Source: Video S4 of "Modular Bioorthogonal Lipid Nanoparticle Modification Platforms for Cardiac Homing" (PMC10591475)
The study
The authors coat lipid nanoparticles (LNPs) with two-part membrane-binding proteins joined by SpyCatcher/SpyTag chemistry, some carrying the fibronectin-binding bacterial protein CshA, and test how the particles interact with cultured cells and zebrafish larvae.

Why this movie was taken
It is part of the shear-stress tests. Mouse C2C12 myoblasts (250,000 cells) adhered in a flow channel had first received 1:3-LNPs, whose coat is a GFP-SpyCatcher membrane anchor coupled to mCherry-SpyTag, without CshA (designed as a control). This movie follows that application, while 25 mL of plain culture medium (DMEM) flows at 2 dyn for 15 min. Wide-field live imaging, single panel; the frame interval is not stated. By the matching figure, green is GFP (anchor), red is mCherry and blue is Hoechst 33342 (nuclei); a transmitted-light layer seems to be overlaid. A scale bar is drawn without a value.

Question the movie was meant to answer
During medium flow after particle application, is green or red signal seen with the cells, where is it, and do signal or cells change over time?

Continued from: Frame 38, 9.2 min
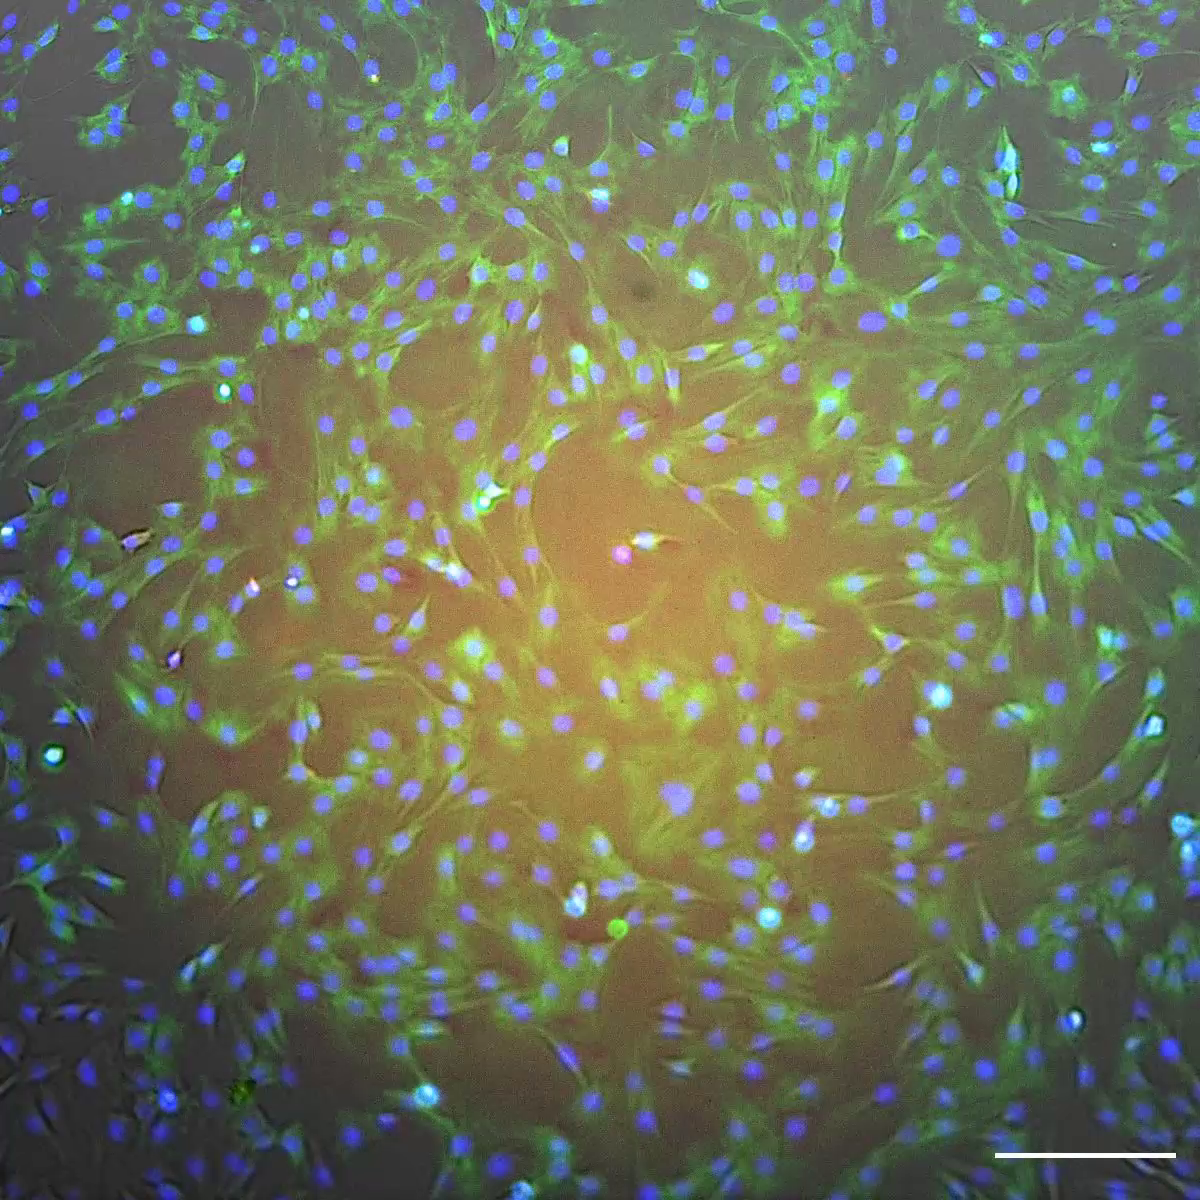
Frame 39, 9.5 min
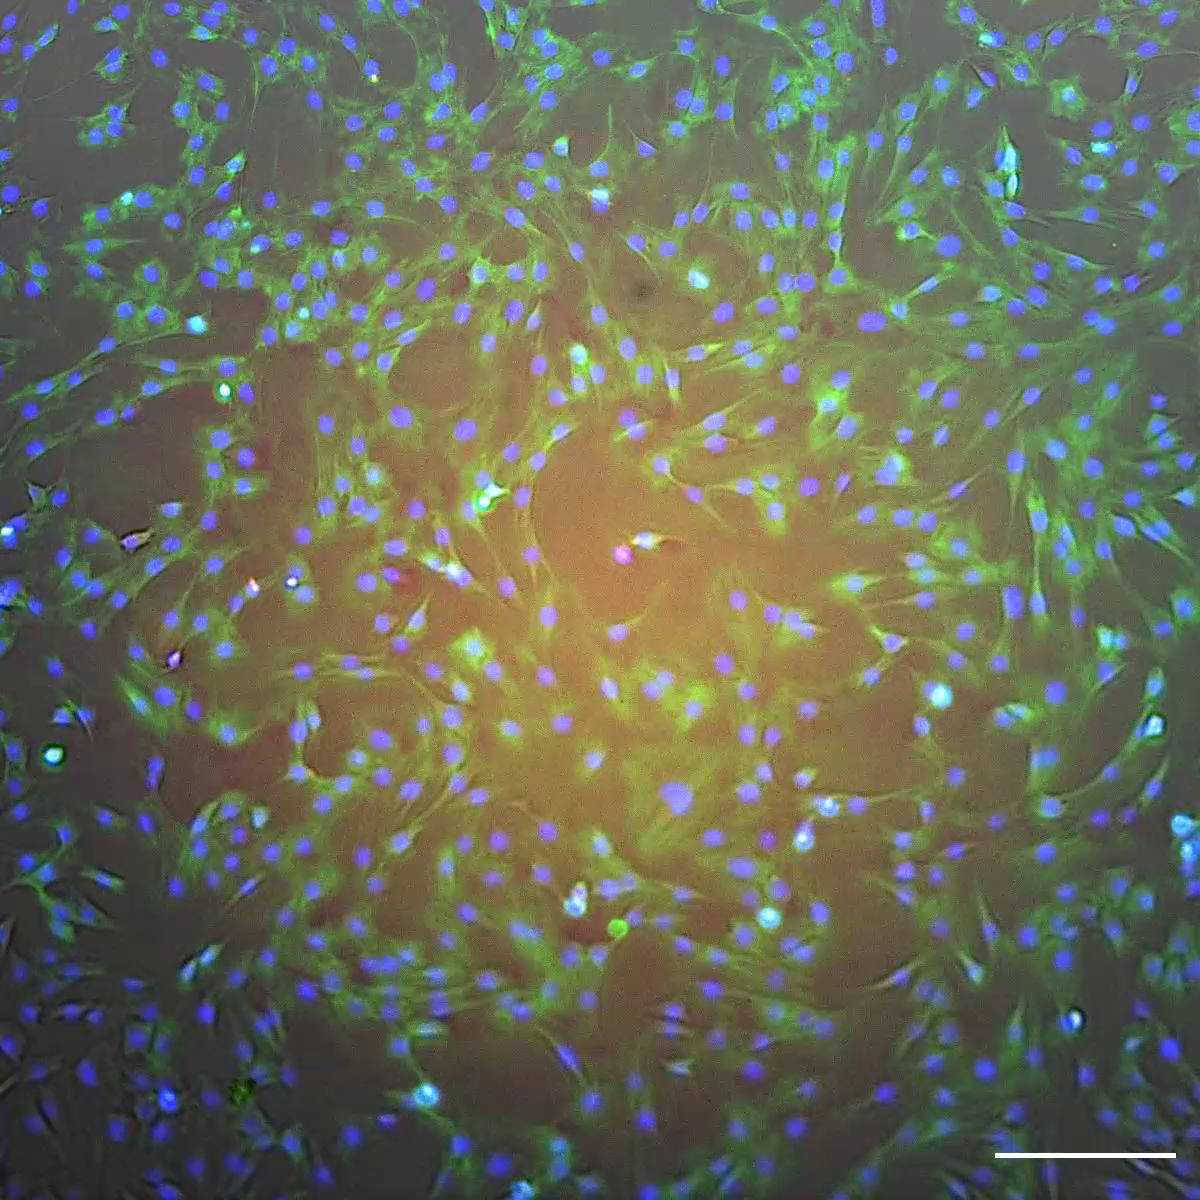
The C2C12 layer does not visibly change over this quarter minute. Around the left-hand gaps, the arching cells that border bare floor keep their processes, and Hoechst-stained nuclei hold the same positions and shapes. One bright, rounded cell at the lower edge of the layer still appears joined to a neighbour by a thin process. That link may help anchor a cell with little spread contact of its own, although the process could simply pass beneath it.

None of the rounded cells I followed here has visibly split or detached, so their state remains unresolved: mitosis in mammalian cells often lasts longer than this movie has run, and dying cells can also stay attached.

The GFP-channel background and mCherry-channel haze sink again, to new lows, over cells and floor together. The GFP pattern in the cells keeps its contrast, so this shows neither particle binding nor loss; the speckled deposit also remains in place. With the haze this low, the rounded body in the central gap stands out most clearly in the mCherry channel, while the nearby myoblasts still show no such signal.

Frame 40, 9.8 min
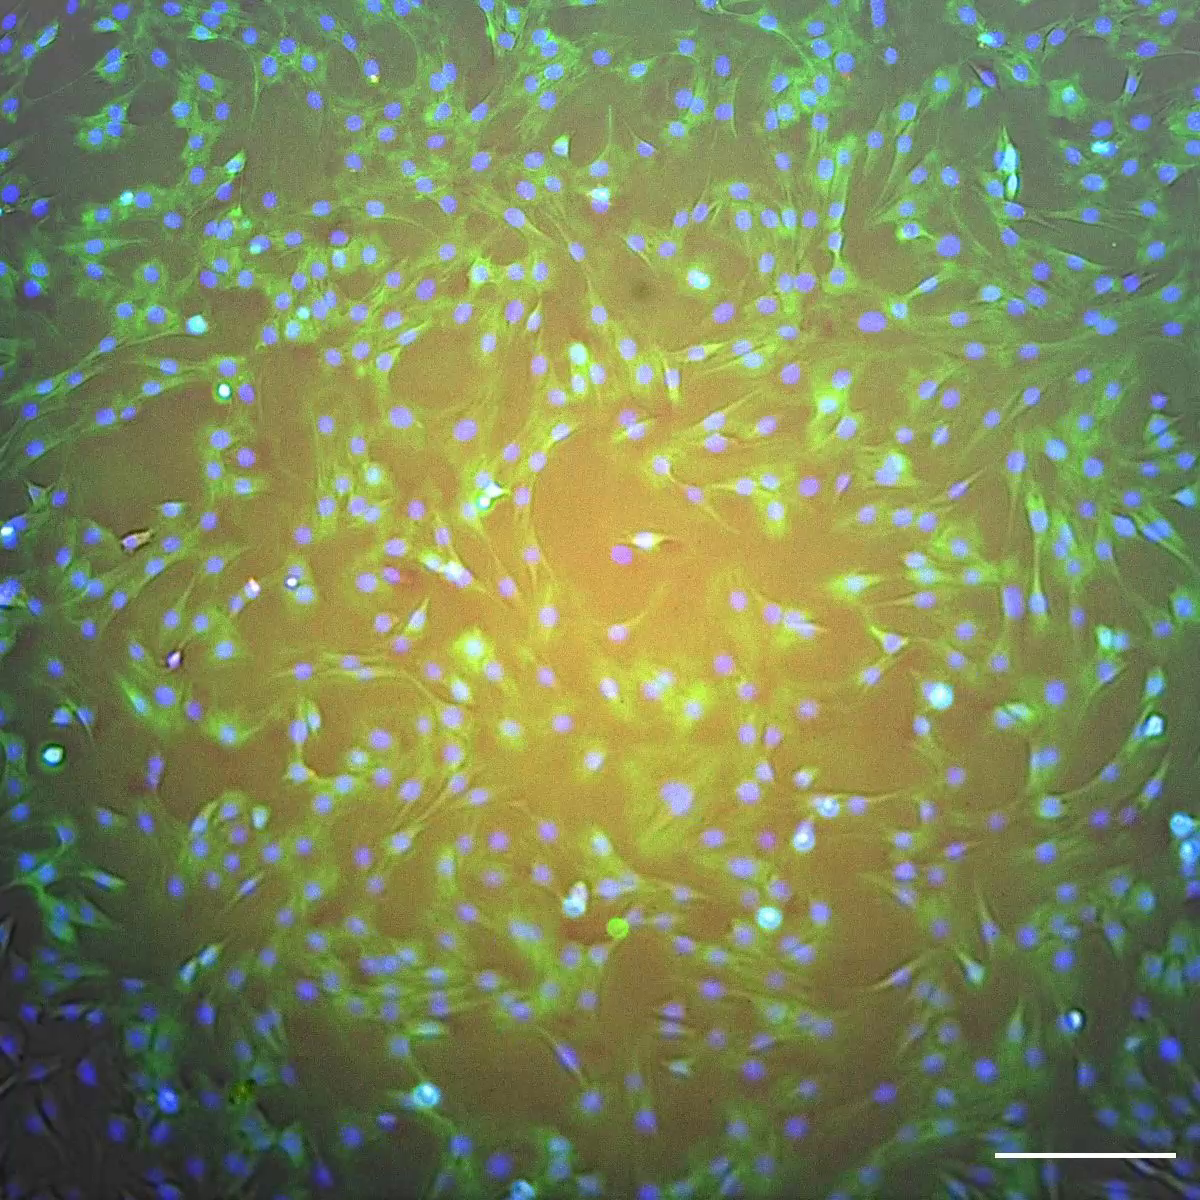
The shear appears to carry off one cell during this frame. The rounded body in the central gap still shows its Hoechst-stained nucleus in place, yet its GFP-channel, mCherry-channel and transmitted-light signal have gone, leaving only bare floor there. Its neighbours show no such mismatch. The channels are probably recorded one after another, so the body most likely let go after its Hoechst image was taken. The extra mCherry-channel signal had lasted until then, so it did not fade ahead of the loss. The body had little spread cytoplasm and no supporting layer, and probably few adhesions; it may have been dying or already dead. The rest of the layer holds: the spindle-shaped neighbour, the arching cells around the left-hand gaps, the giant cell and the rounded cell tethered at the layer's lower edge have not moved or retracted.

GFP- and mCherry-channel background rises together across cells and bare floor, more strongly than in the last few intervals. Myoblasts taking up particles would brighten over their own bodies, in new puncta or rims, but the contrast between cells and floor does not grow. The added step is nearly even wherever signal was not already cut off, so a shifted display baseline is likelier than longer exposure or fluorescent medium. The far lower-left corner again stays dark, as expected below such a cut-off.

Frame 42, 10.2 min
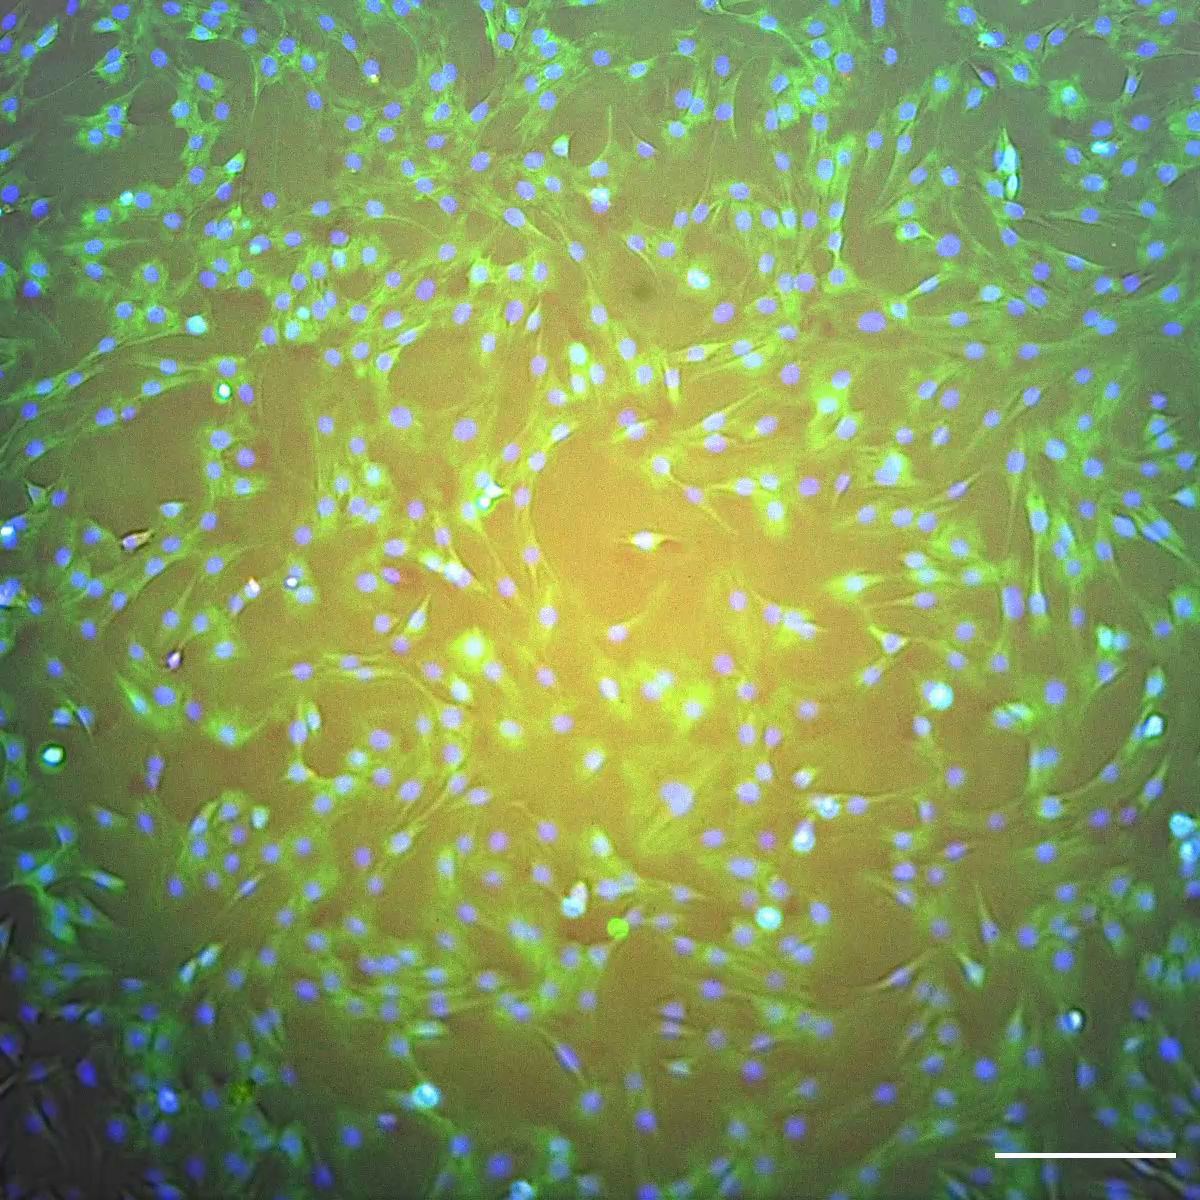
The loss of the rounded body is now complete: its last trace, the Hoechst-stained nucleus still recorded at 9.8 min, is gone by 10.0 min, leaving bare floor with no visible fragment, while its spindle-shaped neighbour stays anchored by its processes. Only this nucleus vanishes and nearby ones keep their stain, so detachment explains the loss better than bleaching or defocus. This corrects my earlier view that both members of the isolated pair gripped well enough at this shear. The constant push of flow may have worn through a few remaining attachments, but the body had shown no clear slide along the floor in the preceding minutes, so it seems to have let go abruptly.

The rest of the layer, including the giant cell and the other rounded cells, holds, so this is a single loss.

By 10.2 min GFP-channel signal rises over cells and floor alike, more than the mCherry-channel haze does. Without new puncta or rims, this does not show particle uptake.

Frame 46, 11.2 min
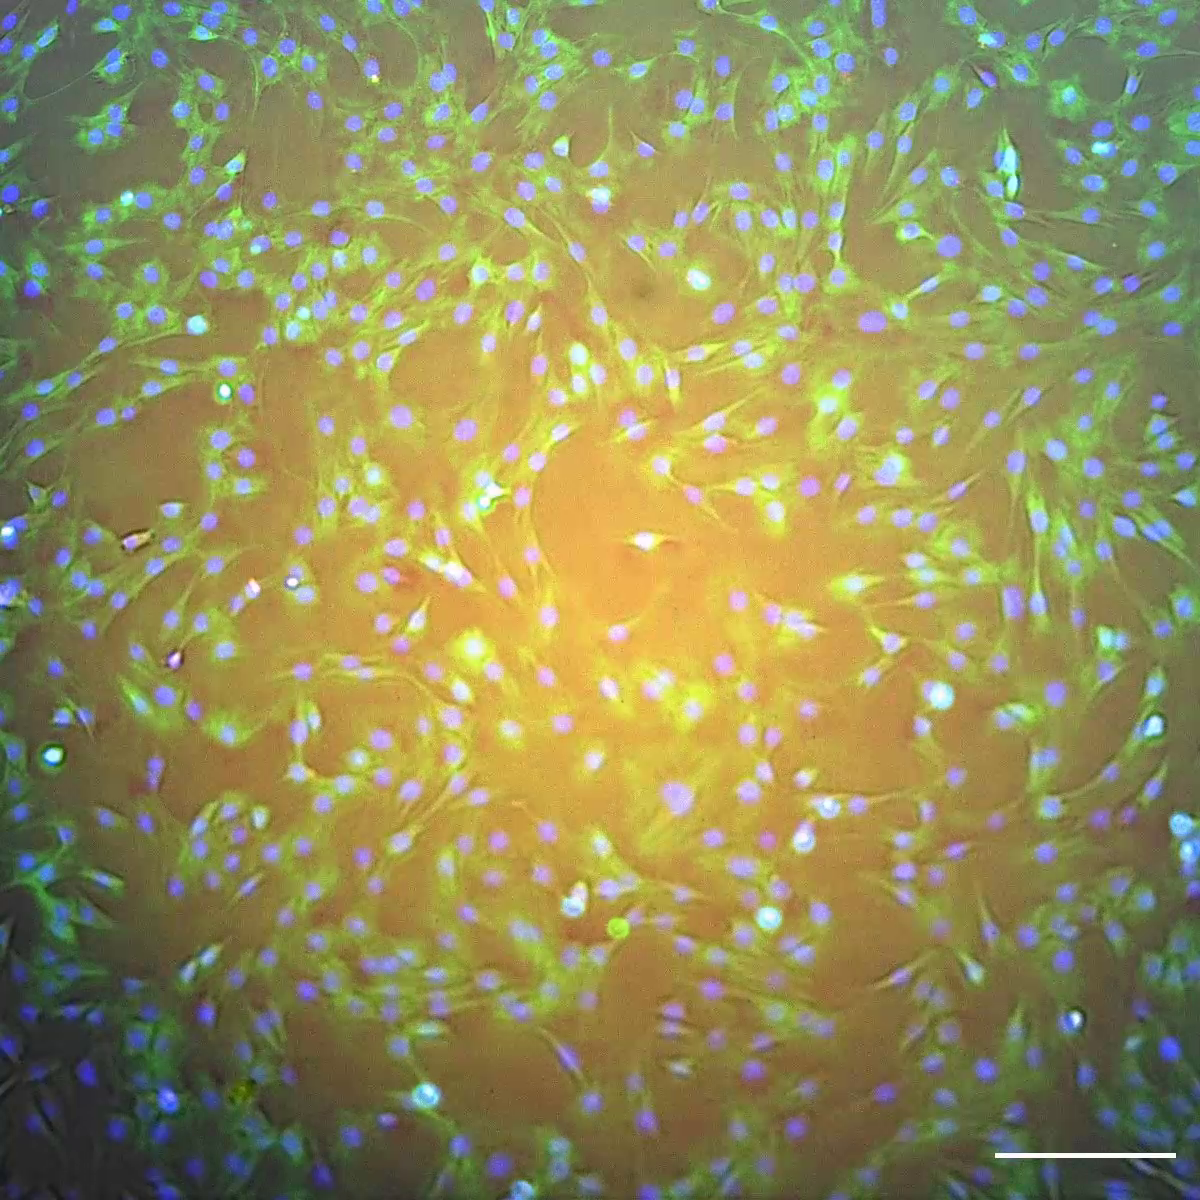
The myoblasts keep their grip, and the loss of the rounded body is not followed by others. Its former site stays bare, while the spindle-shaped neighbour still holds both short processes on open floor, and the cells along the gap and the giant cell neither retract nor move. That fits detachment of one poorly attached cell or remnant rather than the start of general failure under shear.

The GFP-channel background falls back after 10.2 min while the mCherry-channel haze stays level; then, by 11.2 min, the haze jumps over cells and bare floor alike, across nuclei and gaps together, without matching GFP-channel brightening. Because SpyTag locks mCherry covalently to the GFP anchor, arriving intact particles should raise both signals. Acidic endosomes can dim GFP and spare mCherry, but that would produce mCherry inside cells, not over empty floor. Two channels shifting independently, with cell contrast unchanged, fit a fluctuating display baseline better than uptake. A small mCherry-channel patch in cells left of the central gap stands out but was already there, so it remains a local exception.

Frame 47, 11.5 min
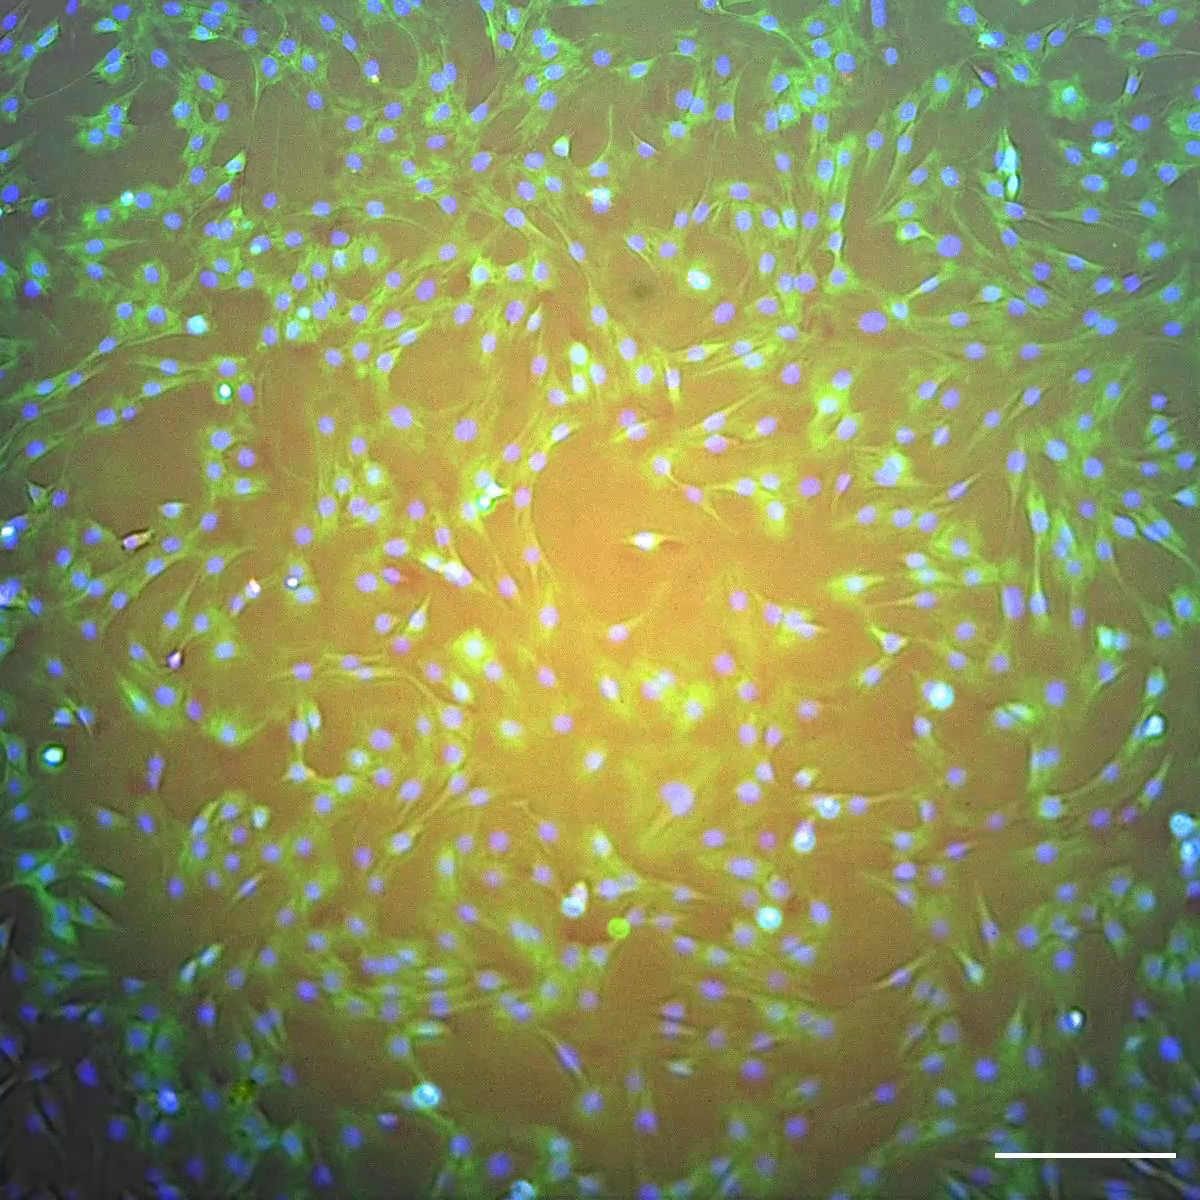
The C2C12 layer does not visibly change over this quarter minute. The spindle-shaped cell in the central gap keeps both processes, its lost neighbour's site stays bare, and the rounded cells lower in the layer remain attached, so the single detachment has still not spread.

The mCherry-channel haze that rose by 11.2 min eases again over nuclei, cytoplasm and bare floor together. Covalently coupled coat taken into myoblasts would not leave them and the empty floor in step within seconds, so this reversal supports fluctuating exposure or display over uptake. GFP-channel signal keeps the same streaks and perinuclear brightness, and stands out more only because the haze is weaker.

As the haze falls, the reddish patch left of the central gap stays distinct, and one nucleus to the right of the giant cell remains redder than its neighbours. These may be local deposits or damaged cells that autofluoresce or trap protein, but they are too rare to indicate general mCherry binding.

